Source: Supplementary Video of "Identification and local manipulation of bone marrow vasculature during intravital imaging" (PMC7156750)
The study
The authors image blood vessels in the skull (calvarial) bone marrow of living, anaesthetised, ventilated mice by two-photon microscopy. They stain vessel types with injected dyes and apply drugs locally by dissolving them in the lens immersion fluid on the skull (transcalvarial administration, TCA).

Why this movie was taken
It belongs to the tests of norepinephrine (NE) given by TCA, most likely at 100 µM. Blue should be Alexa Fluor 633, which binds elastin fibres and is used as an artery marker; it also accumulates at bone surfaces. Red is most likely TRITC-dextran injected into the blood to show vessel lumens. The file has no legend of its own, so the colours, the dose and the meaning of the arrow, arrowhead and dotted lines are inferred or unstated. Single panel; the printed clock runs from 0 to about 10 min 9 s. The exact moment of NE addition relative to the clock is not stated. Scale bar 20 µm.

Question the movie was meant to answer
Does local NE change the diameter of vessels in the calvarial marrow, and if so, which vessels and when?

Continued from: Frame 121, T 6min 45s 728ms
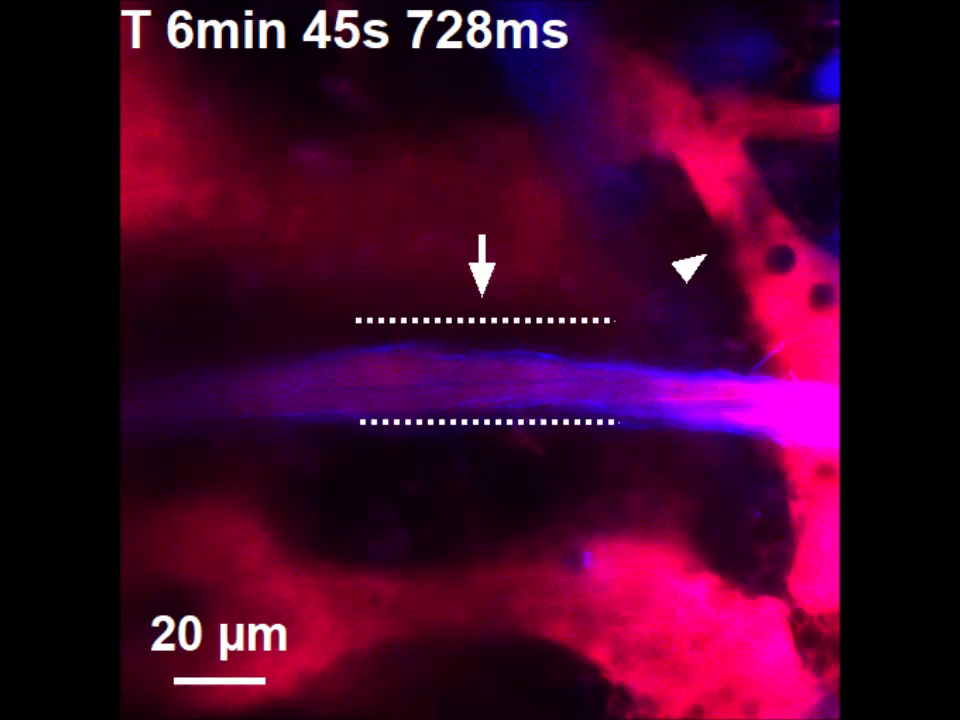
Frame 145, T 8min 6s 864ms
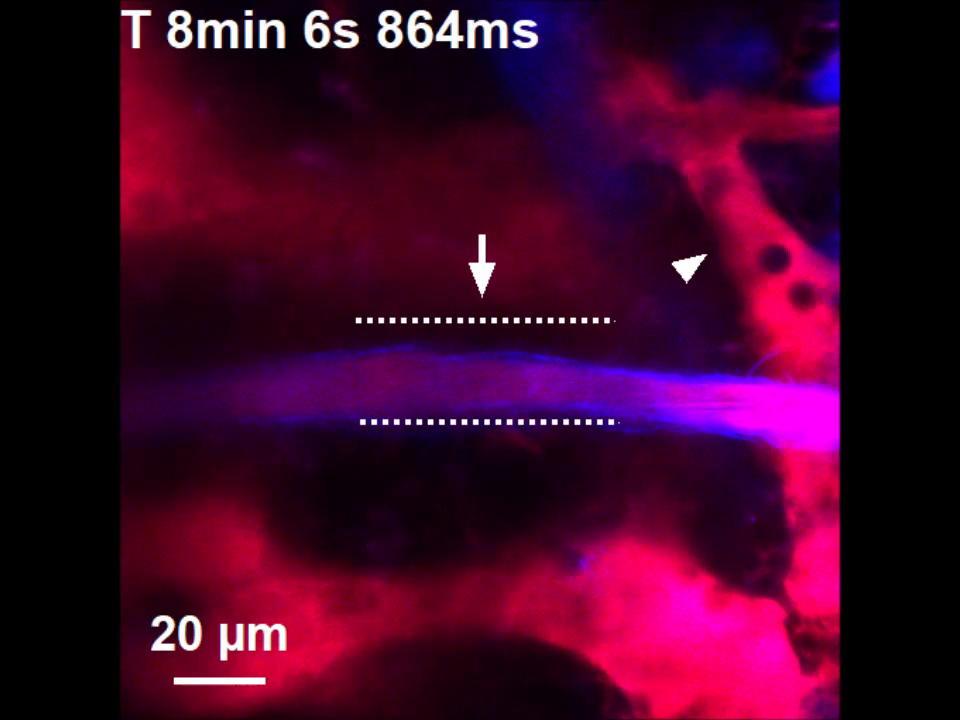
The artery's tone is not fixed: it tightens slightly, then begins to relax. The lumen at the arrow dips from just under 12 µm to about 10.7 µm around 7 min 16–36 s and reopens to about 12 µm by 8 min 7 s, against 14 µm at the start. Toward the bright end it stays near 8.5–9 µm, so smooth muscle there is still holding a strong constriction. Swings like this could be slow vasomotion on top of the drug's tone, or changing drug level or blood pressure; nothing here separates them. Lengthwise streaks continue, so flow persists.

In the sinusoid, the original pair of cells lingers, then is lost among arriving cells by 7 min 26 s as plasma signal becomes dim and mottled. A new pair is clear by 7 min 46 s and moves roughly 5–7 µm toward the artery over 20 s, ending almost where the first pair had been. This replacement points to slow flow or weak adhesion at that site, and makes cell tracking across earlier intervals less certain. The inner margin is briefly notched, then recovers, so passing cells or focus explain it better than sinusoid contraction.

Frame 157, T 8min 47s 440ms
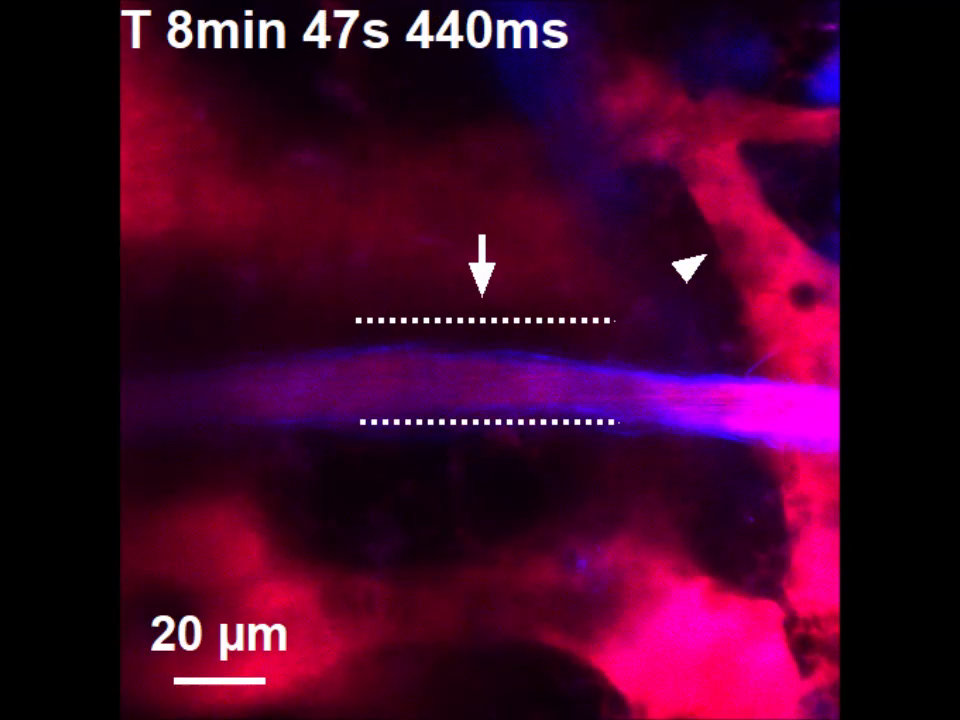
The artery relaxes further at the arrow, while cell-rich blood probably refills the sinusoid-like channel below. Its lumen there widens to about 13 µm by 8 min 27–37 s, close to the starting 14 µm, mainly as the lower edge moves outward. Toward the bright end it reopens only to nearly 10 µm, so the constriction persists there. Lengthwise streaks near the bright end show that blood still passes.

In the arrowhead sinusoid, both cells creep toward the artery by 8 min 17 s. The leading cell is gone from its place ten seconds later, while the trailing one appears to advance about 10 µm over 40 s, ending where the leader began. Successive cells taking nearly the same path fits slow rolling or flow-assisted creeping along the endothelium, although a replacement cell is possible.

In the channel below, dextran fades mainly after 8 min 17 s from the link and part of the wider region. Cells displacing plasma would explain this, but the marrow island's edge also softens, so a focus shift may contribute. Sinusoid constriction is not established.

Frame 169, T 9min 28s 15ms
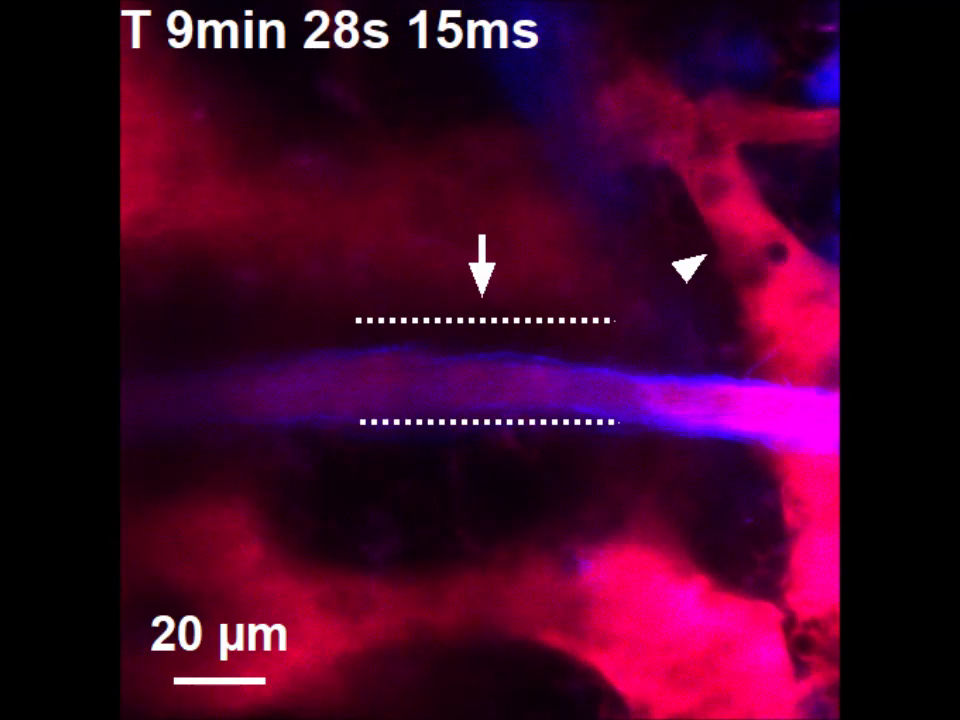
The artery begins to tighten again while plasma replaces blood cells in the channel below. Its lumen at the arrow stays near 13 µm until 9 min 7 s, then falls to about 12 µm by 9 min 28 s; toward the bright end it goes from about 10 to 9 µm. Smooth muscle regaining tone would do this. Lengthwise streaks are clear through 9 min 17 s, then look grainier, which is too brief a change to call altered flow.

In the channel, a dark notch at 8 min 57 s disappears, then dextran spreads back into the wider part and link, mainly after 9 min 7 s. The lower margin hardly moves. This recovery while the artery is narrowing argues that the previous dimming was not lasting sinusoid constriction; changing cell content fits better, though focus may contribute.

In the arrowhead sinusoid, the previous cell leaves its place within ten seconds. Another is sharp upstream by 9 min 7 s, barely moves, then creeps about 2–3 µm toward the artery, fitting intermittent leukocyte adhesion. A second shadow nearer the artery is gone by 9 min 17 s, so cells there travel at different speeds.

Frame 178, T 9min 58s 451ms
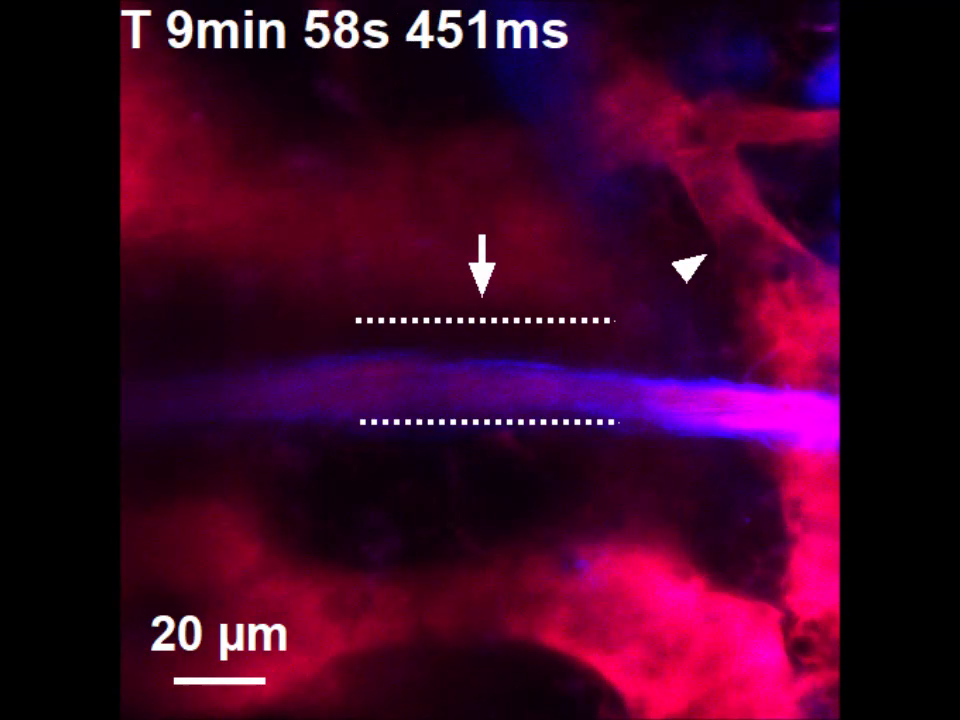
The artery tightens again, while its neighbouring sinusoids fill with cells. Its lumen at the arrow narrows from about 12 to 10.7 µm, mostly by 9 min 48 s, and toward the bright end from about 9 to 8.5 µm. The upper elastin edge moves inward by about 1–2 µm while the lower edge hardly moves. Smooth muscle adding tone fits, especially as the artery had just been wider, but dextran dims across several vessels together, so a focus shift could contribute. Lengthwise streaks near the bright end show that flow continues.

In the arrowhead sinusoid, the wall-associated cell creeps about 5 µm toward the artery over 30 s, again probably an adhering leukocyte. Larger shadows gather just downstream by 9 min 38 s. Dextran then fades across the vessel, leaving a brighter strip along its outer wall, and another shadow appears at the upstream junction. Cells crowding out plasma explain this better than contraction, since the outer wall barely moves. The channel below also becomes mottled and dimmer, so its last plasma filling was temporary.

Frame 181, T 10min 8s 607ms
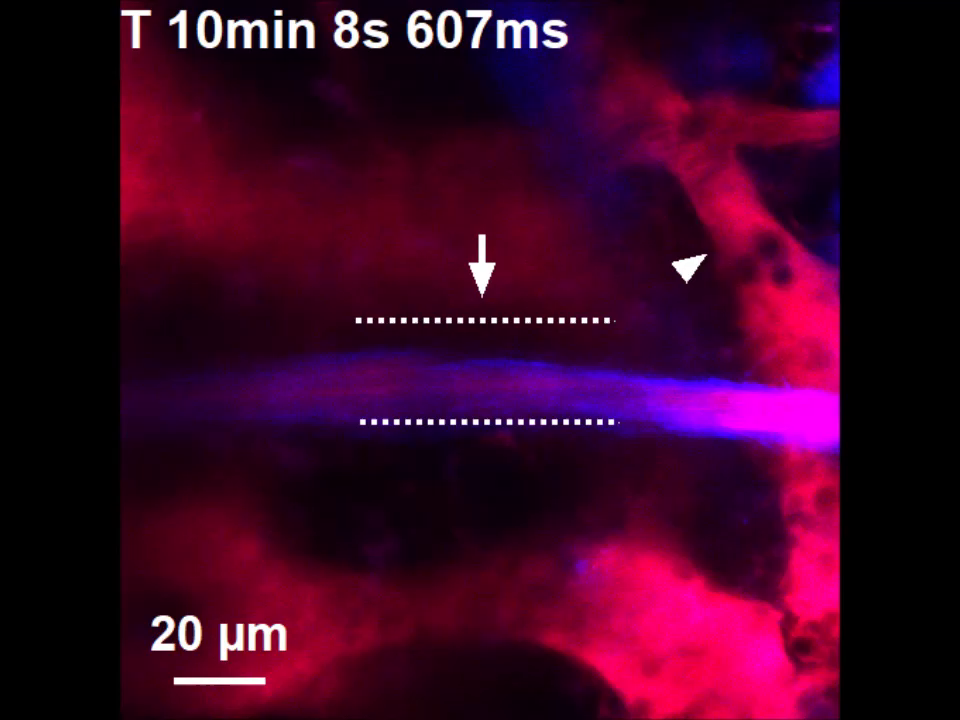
Plasma re-enters the arrowhead sinusoid while the artery ends constricted. Dextran refills the dim stretch within ten seconds and the inner margin regains its earlier position, so the fading was cell crowding or a focus shift, not lasting sinusoid contraction. Three shadows about 5 µm wide now stand out there. One is almost where a shadow sat before, probably an adherent leukocyte; the other two may have just arrived or been hidden in the crowd. The channel below stays mottled and its link dim.

The artery's lumen measures about 11 µm at the arrow and 9 µm toward the bright end, so the latest tightening has held for at least 20 s. Streaks near the bright end still show flow.

Overall, the artery has narrowed by about a quarter at the arrow and nearly a third toward its bright end, with tone rising and falling at the arrow, while the arrowhead sinusoid showed no sustained change in width. This fits smooth-muscle-dependent norepinephrine action, but the unknown dosing time and lack of a control here leave causation unproven.

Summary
Skull marrow receives blood through arteries, whose smooth muscle can change calibre, and drains it through wide sinusoids with little contractile wall. Here the artery's dextran-filled lumen was about 14 µm wide at the arrow and 13 µm toward the bright end at 0 s. It narrowed first beyond the arrow, to about 10.6 µm by 1 min 21 s, then paused. The main constriction came between about 2 min 50 s and 3 min 40 s: the arrow fell from 13 to under 10 µm and the bright-end stretch to about 9 µm. The arrow then swung, to about 12 µm at 5 min, 10.7 µm near 7 min 20 s, 13 µm near 8 min 30 s and 11 µm at the end. The bright-end stretch stayed at roughly 8.5–10 µm.

The arrowhead sinusoid drifted with the tissue but kept its width. Its contents changed continually, as plasma and cell-sized shadows replaced one another, some lingering or creeping toward the artery. The channel below was crowded with cells at 0 s and largely plasma-filled by 1 min 51 s, with later swings.

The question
Largely, the artery narrowed and the sinusoid did not. The loss was about a quarter at the arrow and nearly a third toward the bright end by the end, with little change toward the dim end during the main step. Narrowing of this size should raise the segment's resistance disproportionately [PMC10953087]. Elastin and dextran agree; elastin signal strengthened as dextran dimmed, and surrounding bone and marrow kept their pattern during the main step. Focus drift is therefore an unlikely cause of that step, though slow drift runs through the movie. The selectivity fits norepinephrine acting on arterial smooth muscle. Timing relative to the drug and causation stay open, because the dosing time is unknown and there is no vehicle control, blocker or washout here.

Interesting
1. Arterial tone rose and fell at the arrow, with wide points about 3.5 min apart, while the bright-end stretch mostly held. This could be slow vasomotion, or changing drug level or blood pressure. Fairly sure of the swings; unsure of the cause. Image for longer with z-stacks and a blood-pressure trace, before and after norepinephrine with and without an α1 blocker.

2. Cell-sized shadows pause and creep toward the artery in the arrowhead sinusoid, two being sharp at 8 min 7 s. They may be leukocytes adhering to endothelium. Moderately sure; identities are uncertain across 10-s gaps. Label leukocytes (anti-CD45), image faster and block selectins or VCAM-1, with and without norepinephrine.

3. The channel below swings between cell-rich and plasma-rich filling, beginning before the main arterial narrowing. Uneven splitting of red cells at branches could cause this without local constriction. Fairly sure that contents change; unsure why, since focus may also shift. Track labelled red cells through upstream branches in z-stacks, before and after vehicle or norepinephrine.

